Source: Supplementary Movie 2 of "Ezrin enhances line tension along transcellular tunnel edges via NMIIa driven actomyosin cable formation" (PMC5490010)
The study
The authors work on transendothelial cell macroapertures (TEMs), tunnels that pass right through a single endothelial cell and are triggered by bacterial toxins that inhibit RhoA. They combine microscopy, laser ablation and a physical model borrowed from liquid dewetting to ask what controls the size of these tunnels.

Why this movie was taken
It is part of the basic description of the actin cytoskeleton at TEMs, without laser ablation or gene knockdown. Human umbilical vein endothelial cells (HUVECs) express LifeAct-GFP, which labels F-actin (shown in greyscale, brighter where there is more F-actin signal). The cells were treated for 24 h with the RhoA-inhibiting toxin exoC3 at 100 µg/ml. Single panel, cropped field, one frame every 2 s, 30 frames; the printed clock runs from 00:00 to 00:58 (min:s). The scale bar printed in the frames is 5 µm (the caption says 10 µm; the printed bar is used here).

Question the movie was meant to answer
How is F-actin distributed in the region of a TEM, and does this distribution change over time?

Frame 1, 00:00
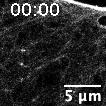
This is part of one endothelial cell, a type that lines blood vessels as a very thin sheet. Normally RhoA, acting through ROCK and formins, keeps myosin-bearing stress fibres assembled, and their contractility holds the cell thick enough to keep its upper and lower membranes apart. ExoC3 inactivates RhoA. From other work, the cell then relaxes and spreads, the two membranes can meet and fuse, and a tunnel opens as membrane tension pulls its edge outward, much as a dry patch grows in a liquid film. Line tension along the rim opposes that widening, and actin is a candidate source, so the movie asks where F-actin sits around a tunnel and whether it reorganises.

After 24 h of toxin, the cell here has little contractile architecture left: LifeAct shows a faint, patchy mesh with a few thin, roughly parallel bundles, probably stress-fibre remnants, and scattered puncta of uncertain identity. F-actin is strongest in a continuous cable along the free cell margin. Just inside that margin, a rounded actin-free gap over 1 µm across, cut off by the crop, has a modestly enriched border; it may be an existing tunnel, though LifeAct alone cannot show that it passes through the cell. The cytoplasm further in, all within about 15 µm of this margin and so probably part of the thin cell periphery where such tunnels preferentially open (PMC10959525), has no clear opening; its dim patches could simply be thin or actin-poor regions.

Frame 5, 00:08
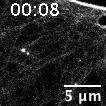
The cell is still turning over F-actin in small, local patches, even with RhoA inhibited, but it has not opened a new tunnel. One punctum in the cytoplasm brightens steadily over these 8 s and a second appears right beside it from about 00:04, while the punctum about 2 µm away fades out. Opposite changes in neighbours argue against a simple focus shift and suggest separate assembly and disassembly, perhaps by Arp2/3, which does not need RhoA. A faint thin bundle also leads away from the brightening pair, but whether it feeds or anchors them is unclear. They could be endocytic patches, small actin nodes or the first actin at a membrane contact; nothing here distinguishes these.

The marginal cable and the gap beside it keep almost the same form, so if that gap is a tunnel, its edge is near force balance on this timescale. The remaining thin bundles flicker without a clear trend.

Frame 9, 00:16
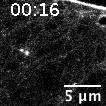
The cell continues to remodel actin locally, and the newer of the two puncta catches up with its older neighbour. The newer one jumps in brightness at about 00:10 and slightly outshines the older one from 00:14, while the older one weakens by only about a tenth. They stay less than 1 µm apart and drift only slightly, as does the neighbouring actin, so this looks more like separate assembly at two sites than transport, though LifeAct intensity cannot exclude small changes in height.

The thin bundles are losing definition: the one leading from the pair has largely faded by 00:16, and the longer one below it, still continuous at 00:12, is reduced to fragments. The strip of cytoplasm they cross has lost almost a fifth of its F-actin signal since the start, against about 7% typically elsewhere, so this is more than bleaching. With RhoA inhibited, formin and myosin support for such bundles is probably weak, but they are near the noise and may have left focus.

Beside the persistent marginal cable, F-actin brightens on the margin-facing border of the gap from 00:14, and the gap begins to narrow, losing about a fifth of its visible area by 00:16. If it is a tunnel, it is probably starting to close. A rounded dim patch in the cytoplasm stands out at 00:16, but without an actin-enriched rim or sustained darkening it cannot be called a new tunnel.

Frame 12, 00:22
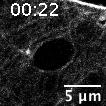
The cell has opened a new tunnel, a TEM, with its nearest edge about 6 µm from the free margin. Intact at 00:16, this region is by 00:18 an opening about 4.8 µm long and 3 µm wide, as dark as the cell-free space outside. Its long axis reaches about 5.3 µm at 00:20 and 5.5 µm at 00:22, so most widening took under 2 s and then slowed. This fits dewetting: membrane tension drives rapid opening, then falls while rim resistance may rise.

F-actin borders the edge only faintly and unevenly at 00:18, and by 00:22 a thin rim stands out clearly along about a third of it, through local assembly, gathering of displaced cortex, or both. The tunnel opened across the strip where the thin bundles had been fading and is elongated along their direction. Local bundle loss may have let the cell thin there, and what remains may resist sideways expansion, but LifeAct does not report thickness. It opened beside the puncta, not at them, weakening the idea that they marked a membrane contact.

Meanwhile the gap near the margin collapses to a slit by 00:20–00:22, as its bright margin-facing border thickens and advances about 0.5 µm into it. This narrowing began before the new tunnel appeared, so actin-driven closure was probably already under way; relief of tension by the new tunnel could have hastened it.

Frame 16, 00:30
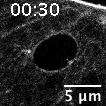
The tunnel has nearly stopped widening, and F-actin now lines most of its edge. It grows from about 5.5 to 6 µm across, mostly by 00:24, on the flank facing the free margin and at the end nearer the old gap; the opposite edge holds. At 00:24 the rim is still faint, and its signal rises by about a fifth more by 00:30, when it stands out along some two thirds of the edge. Most of the slowing therefore precedes most of the actin build-up, as expected if membrane tension relaxes faster than an actin cable assembles (proposed in PMC10959525), although growing line tension may help complete the arrest.

A spot on the lower rim brightens from 00:24, and from 00:28 the cell extends it slightly into the opening as a bright F-actin patch. This is probably an early protrusion; in other work, tunnel closure depends on Arp2/3 (PMC8185649), but here the rest of the edge has not advanced.

The gap near the margin, already a slit, is gone by about 00:28, leaving an F-actin-rich patch. This fits actin-driven closure of an older tunnel. A thin bundle above the new tunnel also becomes clearer, so bundle loss is not one-way.

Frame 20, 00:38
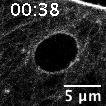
The tunnel has settled at a near-steady size, about 6 µm across, while the cell reinforces its rim. Its edge moves little over these 8 s, and the outline becomes slightly rounder and smoother as F-actin builds from a thin, interrupted line into a broader, nearly continuous band by 00:38. That fits a rim whose line tension now roughly balances membrane tension, although a thicker cytoplasmic edge could also raise the signal, and F-actin intensity does not measure tension.

The patch on the lower rim did not grow into a closing protrusion, as the last note suggested it might. It still projects into the opening at 00:32, becomes compact by 00:34, and then lies flat within the rim. Its actin was probably disassembled or incorporated there.

Elsewhere turnover continues: the punctum beside the tunnel stays bright until 00:34, then fades, and a thin bundle running from the rim toward the free margin sharpens at 00:32–00:34 before dispersing. The F-actin left where the older gap closed also shrinks, as expected once closure is finished.

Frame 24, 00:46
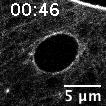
The cell holds the tunnel open near its maximum size while strengthening the F-actin around it. The opening stays just under 6 µm along its long axis, lengthening by at most 0.2 µm, whereas the rim signal rises by about 15% and its remaining gaps shrink, giving an almost closed ring. The ring keeps a similar apparent width, about 0.3–0.4 µm, so it gains F-actin without clearly narrowing. The gain is uneven: from about 00:42 the flank facing the free margin brightens while the opposite flank does not, and by 00:46 it is about one and a half times as bright. Filaments are probably being added or bundled there, though a small tilt or focus change could contribute. The thickened stretch left on the lower rim at 00:38 has evened out by 00:40, which supports incorporation or disassembly there rather than closure. A still size with ongoing actin change suggests the opening is mechanically balanced, not structurally frozen.

Just outside the rim, a thin bundle runs alongside the edge at 00:40–00:42, then gives way to a diffuse F-actin patch by 00:46. This could supply the rim or be independent turnover. Away from the tunnel, a punctum that first stood out at about 00:26 becomes compact and brighter, so local actin remodelling continues there too.

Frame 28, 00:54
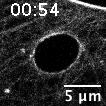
The cell keeps the tunnel open at just under 6 µm while it continues to redistribute F-actin around the edge. The outline moves by no more than about 0.2 µm, but the rim becomes still less uniform: the flank facing the free margin, already brighter at 00:46, gains further and is a band about 0.4 µm thick and some 1.8 times as bright as the opposite flank by 00:54, while that flank stays thin. Total rim signal levels off from about 00:50. Filaments are probably being added or bundled locally, so the ring is not a uniform cable, although a slight tilt of the edge could add to the difference.

The diffuse patch just outside one end of the long axis resolves at 00:48–00:50 into strands converging on the rim, then compacts against it. This supports the idea that nearby actin joins the rim, without proving it. A bright node marks the other end, with a short strand leading away at 00:48; such ends may be where bundles attach and resist rounding.

Elsewhere, the bundle above the tunnel becomes distinct by 00:54. From 00:48 a punctum re-forms where the older member of the original pair had faded, within about 0.2 µm, so this may be a persistent assembly site that cycles despite RhoA inhibition.

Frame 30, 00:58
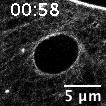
The cell still holds the tunnel open at just under 6 µm, with no closing protrusion by the end of the movie, while F-actin around it keeps turning over. The ring remains continuous and uneven: the flank facing the free margin is a little dimmer at 00:58, but no more than it has fluctuated between frames, and it stays about one and a half times as bright as the opposite flank. This enrichment has therefore lasted since about 00:42. A faint strand joins this flank obliquely from the cytoplasm at 00:56–00:58, and may be exchanging filaments with the rim or simply be attached there.

The bright node at one end disappears by 00:56 without that end visibly retracting or rounding, which weakens my suggestion that it was an anchor resisting rounding. The patch at the other end persists as a diffuse mesh, so it was not simply absorbed into the rim. The re-formed punctum brightens and compacts, and the bundle above the tunnel persists.

Overall, F-actin encircles the tunnel mostly after its rapid widening, consistent with a rim that helps stabilise size, though this movie does not test that role.

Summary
By inactivating RhoA, ExoC3 probably leaves this endothelial cell with little contractile support, so it is thin enough for its upper and lower membranes to meet and fuse. The cell begins with a sparse F-actin mesh, thin bundles and a strong marginal cable. Two of the bundles fade over the first 16 s, and between 00:16 and 00:18 the cell opens a tunnel across the strip they occupied. It is about 4.8 µm long when first seen and about 6 µm by 00:24. This fast-then-slow opening fits dewetting, in which falling membrane tension comes to balance rim line tension. F-actin is faint at the edge at 00:18, stands out along about a third of it by 00:22 and two thirds by 00:30, and forms a nearly continuous ring by 00:38–00:46. Its signal rises until about 00:50, to roughly two and a half times that at 00:18. Meanwhile the tunnel rounds slightly, its short axis gaining roughly 0.5 µm after 00:30 and its area about 10%, so size is near-steady rather than fixed. The ring then stays continuous but uneven until 00:58, without closure. An older gap near the margin, possibly another tunnel, starts to narrow at about 00:14 and disappears by about 00:28. Forces were not measured.

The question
F-actin concentrates in a thin band along the tunnel edge, and its distribution clearly changes. At 00:16 no ring foreshadows the opening. F-actin borders the edge faintly and in pieces at 00:18–00:22, along most of it by 00:30, and almost completely at 00:38–00:46. From about 00:42 until the end the flank facing the free margin is the brightest part, and a diffuse mesh lies at one end of the long axis. The movie therefore answers the descriptive question clearly for this one tunnel. It answers the mechanism only partly: by 00:24 the tunnel already has almost nine tenths of its final area while rim signal is about half its later peak. That order fits the proposal that relaxing membrane tension mainly limits spontaneous tunnels, with cable assembly slower (PMC10959525). LifeAct cannot separate new assembly from gathered cortex or a thicker edge, nor show that the ring limits size.

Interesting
First, the older gap closes as the new tunnel opens. Tunnels in one cell may be coupled through shared membrane tension, as a published model assumes (PMC10959525). However, the gap began to narrow, and its margin-facing border to brighten, at about 00:14, before the tunnel was visible. Closure probably began independently, and could even have preceded a rise in tension. Tension-probe imaging, or ablating one tunnel while watching another, would test this.

Second, an F-actin patch projects from the lower rim at 00:28–00:32, then flattens by 00:38 as the ring fills in. It may be an abortive closing protrusion. The change is clear, but its identity is a guess. Imaging Arp2/3 with a membrane marker, and inhibiting Arp2/3, would help.

Third, the tunnel opens where thin bundles had just faded, is elongated along their direction and stays so despite slight rounding. Local bundle loss may favour opening, and residual bundles may make the cell mechanically anisotropic. My confidence is low from one tunnel. Measuring F-actin at future tunnel sites, and tunnel axis against bundle direction, in many cells, including cells on aligned micropatterns, and cutting bundles by laser would test it.

